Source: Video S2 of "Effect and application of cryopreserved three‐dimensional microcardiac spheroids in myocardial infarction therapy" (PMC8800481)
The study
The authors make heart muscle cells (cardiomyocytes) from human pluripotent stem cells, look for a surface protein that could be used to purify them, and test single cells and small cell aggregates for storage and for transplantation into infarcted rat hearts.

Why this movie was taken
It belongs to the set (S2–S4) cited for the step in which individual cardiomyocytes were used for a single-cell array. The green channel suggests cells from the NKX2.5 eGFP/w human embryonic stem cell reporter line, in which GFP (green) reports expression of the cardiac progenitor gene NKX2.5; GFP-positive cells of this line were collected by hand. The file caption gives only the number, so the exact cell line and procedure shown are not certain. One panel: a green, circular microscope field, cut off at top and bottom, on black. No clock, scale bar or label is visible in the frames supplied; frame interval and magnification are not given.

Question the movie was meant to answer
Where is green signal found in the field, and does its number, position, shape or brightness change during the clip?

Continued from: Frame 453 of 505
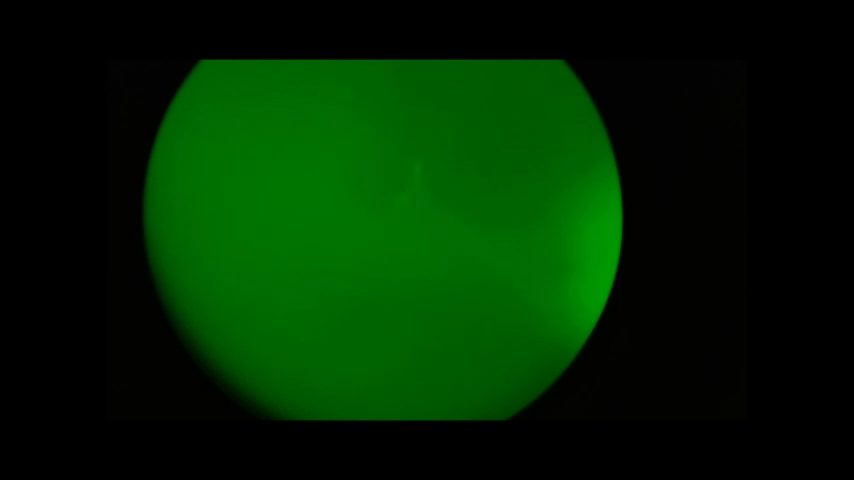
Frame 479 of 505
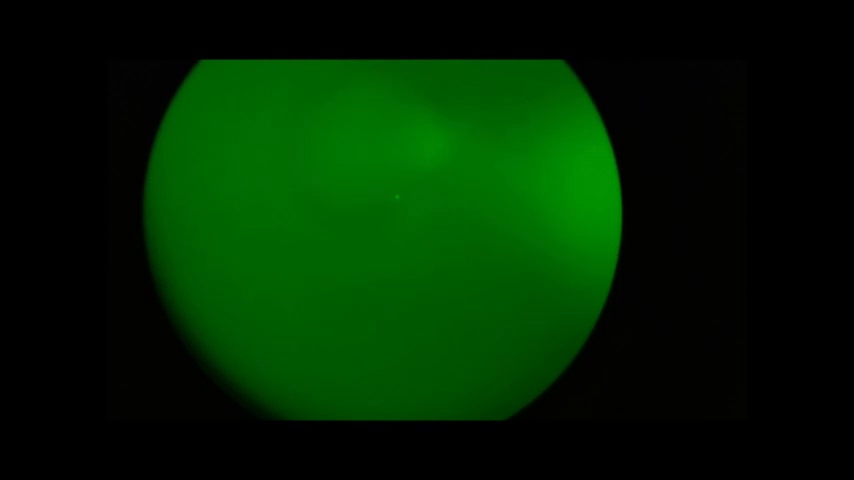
The pipette releases a compact GFP-positive source, most likely the collected cell. The source appears between the two rim marks, slides along one of them, clears the rim and moves away in short bursts, streaked by motion several times. Its fastest step comes late, just before it almost stops a short way off. A jet that simply weakens with distance would slow it steadily, so a pulsed outflow that then ends, or contact with the floor, fits better. The two rim marks stay with the tip as the source departs, so the compact mark in my last note was probably rim glare.

A broad rounded glow appears in front of the mouth just before the source emerges and grows during release, perhaps expelled liquid or a bulging liquid surface scattering light. The tip then blurs and its shaft glow broadens, probably as it lifts away, while the source stays behind as a single point. It is brighter than the two cells left behind were, though dimmer than the picked source had been, which is consistent with the same cell seen at another place and focus. It has kept GFP and not visibly broken up, which argues against gross lysis but does not prove viability. Its reappearance reports delivery and focus, not new NKX2.5 activity.

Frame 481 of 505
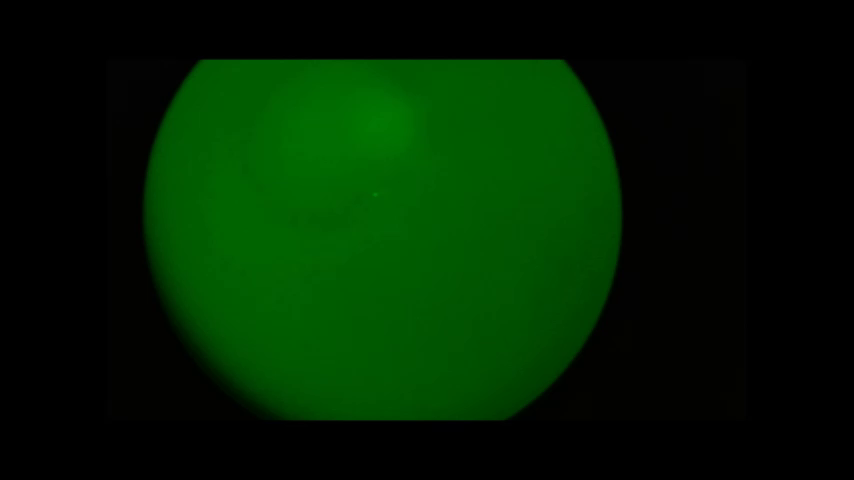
The released cell, now free of the pipette, moves together with its surroundings, so this step does not show whether it is suspended, resting or attached. As the shaft glow fades and then disappears from the edge of the field, the compact GFP-positive source first barely shifts. It then jumps, in a single frame, clearly away from the side where the pipette lay.

The broad rounded glow outlasts the shaft and travels in roughly the same direction, but farther than the cell. That shared motion fits either receiving liquid recoiling as the tip leaves and dragging the cell along, or a nudge to the dish, with cell and glow lying at different heights. Loose drift alone would not move the glow as well. Forming integrin contacts typically takes minutes to hours, so a rounded, just-released cell is unlikely to be firmly attached yet, but that is an expectation and not something seen here. The source stays single and compact, with no visible breakup. Its slight dimming and smear fit motion or defocus, not GFP loss.

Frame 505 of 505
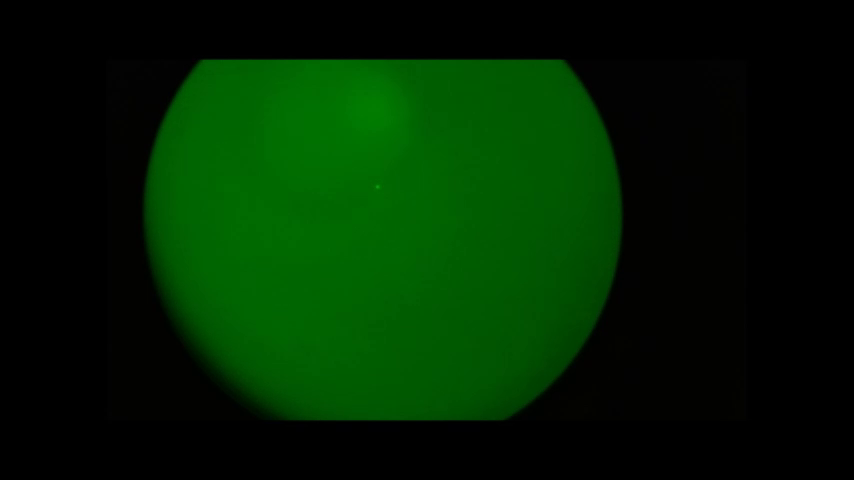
The released cell stays in place as a single compact GFP-positive source, rocking back and forth about one spot instead of drifting away. After one larger shift it makes only small swings, mostly along one line and roughly one every eight or nine frames, and the broad rounded glow swings with it in the same directions but farther. The swings do not clearly die down, so continuing vibration of the dish or microscope, viewed at different heights, fits at least as well as a small drop or well still wobbling after the tip withdrew. Because the glow moves in step, this rhythm is not evidence that the cell is beating. The cell may already rest on the floor, though firm integrin attachment would take longer.

The source becomes rounder and clearer, probably through reduced motion blur or better focus, not new NKX2.5-driven GFP. Its persistence after the pipette has gone supports transfer of one cell without gross lysis, but viability, beating and cardiomyocyte identity remain untested here.

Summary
This system probably consists of dissociated cardiomyocytes derived from human pluripotent stem cells, with GFP reporting NKX2.5 promoter activity. Enzymatic dissociation typically leaves such cells rounded and weakly attached, so gentle flow can move them singly. At frame 1, three separate compact sources and a fainter fourth lie in the field. A pipette comes down near the brightest by frame 77 and draws it briefly toward its mouth by frame 141. By frame 205 it has sucked the source in and carried it up the shaft, while the two neighbours hold their places. Those two remain at frame 257, then shift sideways together, blur and are lost by frame 273, most likely because the dish was moved and its height or the focus changed. From about frames 275 to 417, shifting and then steady haze hides any weak cellular GFP. A tip is clearly recognisable again by frame 453, and a compact source leaves its mouth by frame 479. The source then rocks about one spot to frame 505 after the tip has gone. The likeliest account is transfer of one GFP-positive cell, although it was not tracked throughout.

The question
The movie answers this partly. GFP-like signal lies in three compact points plus a weak fourth at frame 1, in two points plus the same weak one at frame 257, in none distinguishable from haze at frames 279 and 417, and in one at frame 505. Number and position therefore change, mainly through uptake (frames 141–205), movement out of view and focus (by frame 273) and release (by frame 479). The sources stay compact apart from smearing by motion or focus. Their brightness varies with focus and background, and the two left behind keep a steady brightness above their surroundings from frames 205 to 257. No change can be assigned to NKX2.5 activity, because GFP builds up and turns over across hours. Cell identity is unproven: no outline, nucleus or cardiac protein is resolved.

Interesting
First, suction takes one source and leaves its neighbours (frames 141–205). This could mean weak adhesion combined with steep loss of flow away from the mouth. I am fairly sure of the selectivity, less so of adhesion. Calibrated suction at set times after plating, with and without integrin-blocking antibody, would test it.

Second, the sources differ about twofold in brightness early on, and the brightest was taken. This could reflect different NKX2.5 histories or stages of commitment, so picking by brightness might bias the array. Confidence is low, since focus and cell size matter too. Single-cell RNA measurement of NKX2.5 and TNNT2 after calibrated imaging would test it.

Third, the released source stays compact and fluorescent (frames 479–505), suggesting that gross lysis was avoided. I am moderately sure of this, but viability is unknown, and its rocking, shared with the nearby glow and not clearly dying down, points to vibration or moving liquid and is not evidence of beating. A membrane-impermeant dye, later attachment and calcium imaging, compared with unpicked cells, would test recovery.

